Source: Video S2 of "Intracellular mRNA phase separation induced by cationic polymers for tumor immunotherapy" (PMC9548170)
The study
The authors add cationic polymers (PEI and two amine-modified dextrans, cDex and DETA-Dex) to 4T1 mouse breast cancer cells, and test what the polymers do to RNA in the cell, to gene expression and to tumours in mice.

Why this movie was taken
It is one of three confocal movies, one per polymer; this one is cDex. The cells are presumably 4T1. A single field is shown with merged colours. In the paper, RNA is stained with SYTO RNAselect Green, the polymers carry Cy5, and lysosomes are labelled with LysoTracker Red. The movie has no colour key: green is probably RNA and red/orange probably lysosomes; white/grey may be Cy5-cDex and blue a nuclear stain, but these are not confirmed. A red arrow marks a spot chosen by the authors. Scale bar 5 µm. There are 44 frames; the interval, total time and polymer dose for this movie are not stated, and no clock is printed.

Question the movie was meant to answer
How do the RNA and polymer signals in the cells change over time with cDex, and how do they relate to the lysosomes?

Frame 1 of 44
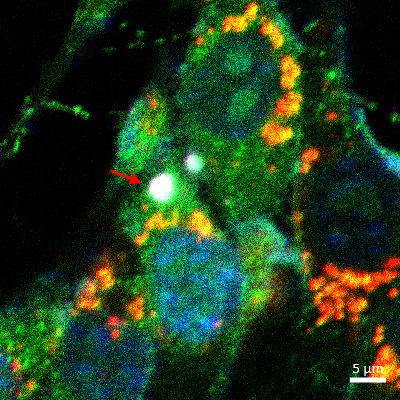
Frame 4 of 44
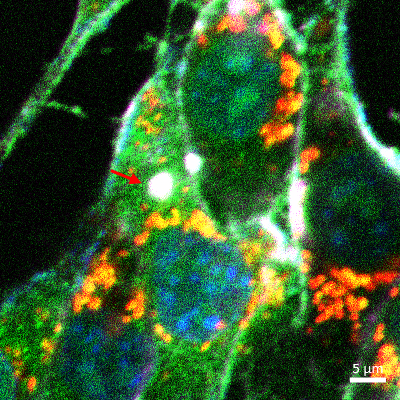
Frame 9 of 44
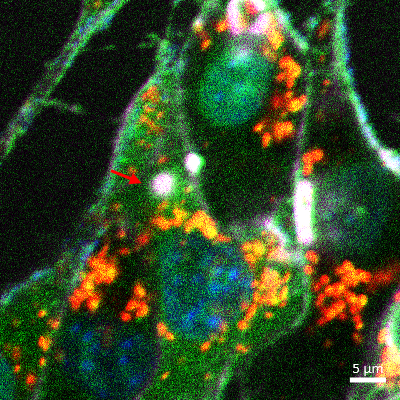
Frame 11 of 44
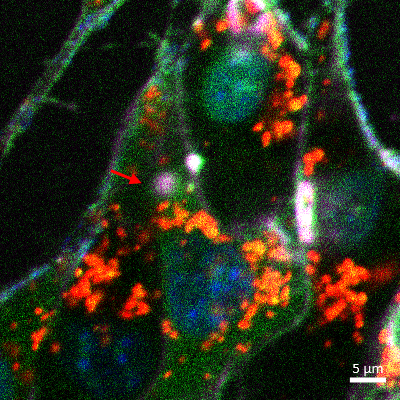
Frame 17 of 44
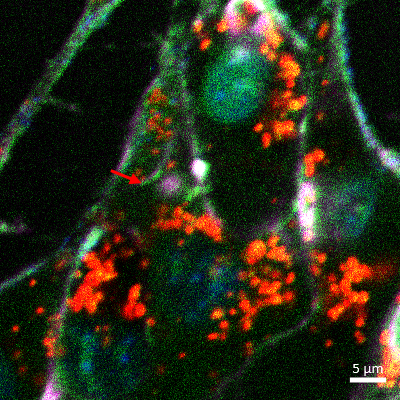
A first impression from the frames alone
One cell's probable RNA signal inverts: cytoplasm empties while the nucleus brightens and narrows. Seen: the upper cell's grainy cytoplasmic RNA-channel signal falls by over a third by frame 4 and is almost dark by frame 9. Its nucleus becomes brighter, smoother and narrower, with less distinct nucleoli. The neighbouring cytoplasm is still bright at frames 5-8. The darkening begins at frames 2-3, before the strong polymer-like coat at frame 4. The opposite signs inside one cell, and the difference from its neighbour, rule out a uniform detector change as the whole explanation for frames 1-8. Knowledge: polycations can permeabilise membranes, and nucleic-acid dyes redistribute when binding sites are lost. Inference: the cell may have lost or masked cytoplasmic RNA, with dye moving to the nucleus and the nucleus condensing. The main rival is a section shifting upward through the cell, or the cell changing height, as borders elsewhere change in the same frames.

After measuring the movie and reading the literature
Nuclei brighten as some polymer-treated cells empty
In films of cancer cells given cationic polymers, the RNA-dye signal rose in 11 of 14 measured nuclei and clearly fell in the cytoplasm at the same time or just before in 5 of 9 cells, which may reflect membrane injury, though no viability dye was used to test that.

No movie here has a viability dye, a vehicle control or a z-stack, so what follows separates what is seen from a cause that is untested.

Seen: the upper cell in the cDex movie does what the first reader described. Cytoplasmic green falls 100 to 50 over frames 1-8 while the nucleoplasm rises 60 to 141; the nucleus-to-cytoplasm ratio goes from 0.6 to 2.8, and 8.4 at the end. The ratio survives the field-wide intensity drop around frames 8-10, which makes the later darkness look stronger than it is. Blue also rises in that nucleus and the focal plane moves, so part of the brightening and narrowing may be optical.

It is not one cell only. Green rises in 11 of 14 measured nuclei across the three movies. The stricter pattern, cytoplasm falling with or just before nuclear brightening, holds in 5 of 9 cells with usable paired boxes: three in the cDex movie (one weak), one in PEI, one in DETA-Dex. Two PEI cells brighten their nuclei without overall cytoplasm loss, and two DETA-Dex neighbours do not brighten.

The clearest single event is in the DETA-Dex movie. Between frames 24 and 25 one cell's border jumps outward; within two frames LysoTracker falls from 52 to 22; its nucleus then rises from 27 to 127, while a neighbour's nucleus stays at 41-43. Its cytoplasm and LysoTracker had already been falling, so the jump is a step in a longer process.

Interpretation: membrane injury in individual cells at different times, with dye then binding nuclear nucleic acid, is the best reading, about 60%, and about 50% for the upper cell. Against it, an abrupt lysosome loss timed to the nuclear rise was found in only two cells and in none of the three inverting cDex cells. Swelling was measured in one cell. Cytoplasmic RNA loss as such is not shown.

The paper partly anticipates this: it reports direct polymer entry and PI uptake, but Fig 2j puts PI-positive cells at 1.4% for cDex and 2.7% for PEI at 10 ug/ml. The filmed fields may be unrepresentative, and the movie dose was not found. Fig 2i shows this field near its start only, and the text presents the videos as droplet formation and degradation. SYTO 13 can itself kill filmed neurons (PMC3599614), so dye and light remain open causes.

Polycation membrane toxicity is long known; the new part is the per-cell timing in these videos. The practical caution is that fading RNA-dye signal here should not be taken as RNA degradation without a viability dye, z-stacks and a vehicle control.

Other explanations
1. Focus shift or cell-height change as sole cause in the upper cell: 15%. For: basal fibres fade, middle nucleus blurs, blue also rises, nucleus narrows. Against: N/C staggered between neighbours; in the DETA-Dex bottom cell neighbours are unchanged through the event.
2. Gain, display or bleaching alone: 2%. For: field-wide steps at main f8-10 and f29-30 and a likely one in the PEI movie at f41-42. Against: N/C differs between cells.
3. Polymer masks or strips cytoplasmic RNA in a still intact cell and dye moves to the nucleus: 15%. For: flat whole-cell green f1-8, lysosomes kept in the upper cell. Against: swelling and LysoTracker collapse in the DETA-Dex cell; dye movement itself not tracked.
4. Polymer signal or bleed-through in nuclei: 5% as sole cause. Upper nucleus red stays at 9 or below while green reaches 141; right nucleus red rises 1 to 24, so it may contribute there.
5. Apoptotic mRNA decay: 3%; it spares rRNA (PMC4862650), so would not readily remove most dye signal.
Cause of any injury is a separate question: dye toxicity or light remains open (about 30%), because SYTO 13 alone caused necrosis in filmed neurons within 3 h (PMC3599614) and no vehicle movie exists.

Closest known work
Nearest opened: PMC9548170 (source): the same polymers let PI into 4T1 cells, by endpoint flow cytometry. Left as new: per-cell timing of the RNA-dye change in the videos.
PMC3599614 (opened): SYTO 13 time-lapse causes necrosis in neurons. Same: SYTO dye and filmed death. Differs: other dye and cells, no polymer, no cytoplasm-to-nucleus measurement in the passages read.
PMC4862650 (opened): apoptotic mRNA decay with rRNA retained, by FISH. Differs: no polymer, no nuclear dye gain.
Abstract only: PMC8192121 (cytoplasmic mRNA decay in early apoptosis), PMC10657445 (swelling and membrane rupture), PMC13352621 (cationic peptides, nucleolar RNA coacervates).
Polycation membrane toxicity is established knowledge. Searches gave no time-lapse of this inversion; the search covers open titles and abstracts only.

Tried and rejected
Blue-mask nucleus size at f4 and after f21 (leaks). Cytoplasm graininess: within noise f5-19, so loss of grain is not confirmed. DETA-Dex upper-right N/C: border in the box. Main middle cell: defocus and box starting outside the cell. PEI n1 and n3 as full inversions: cytoplasm does not fall overall. Middle-cell lysosome area: bright border in the box. Whole-cell green constancy: suggestive only. Earlier wording that injury 'spreads' and that lysosome loss is general: withdrawn, since neither is supported by the counts.

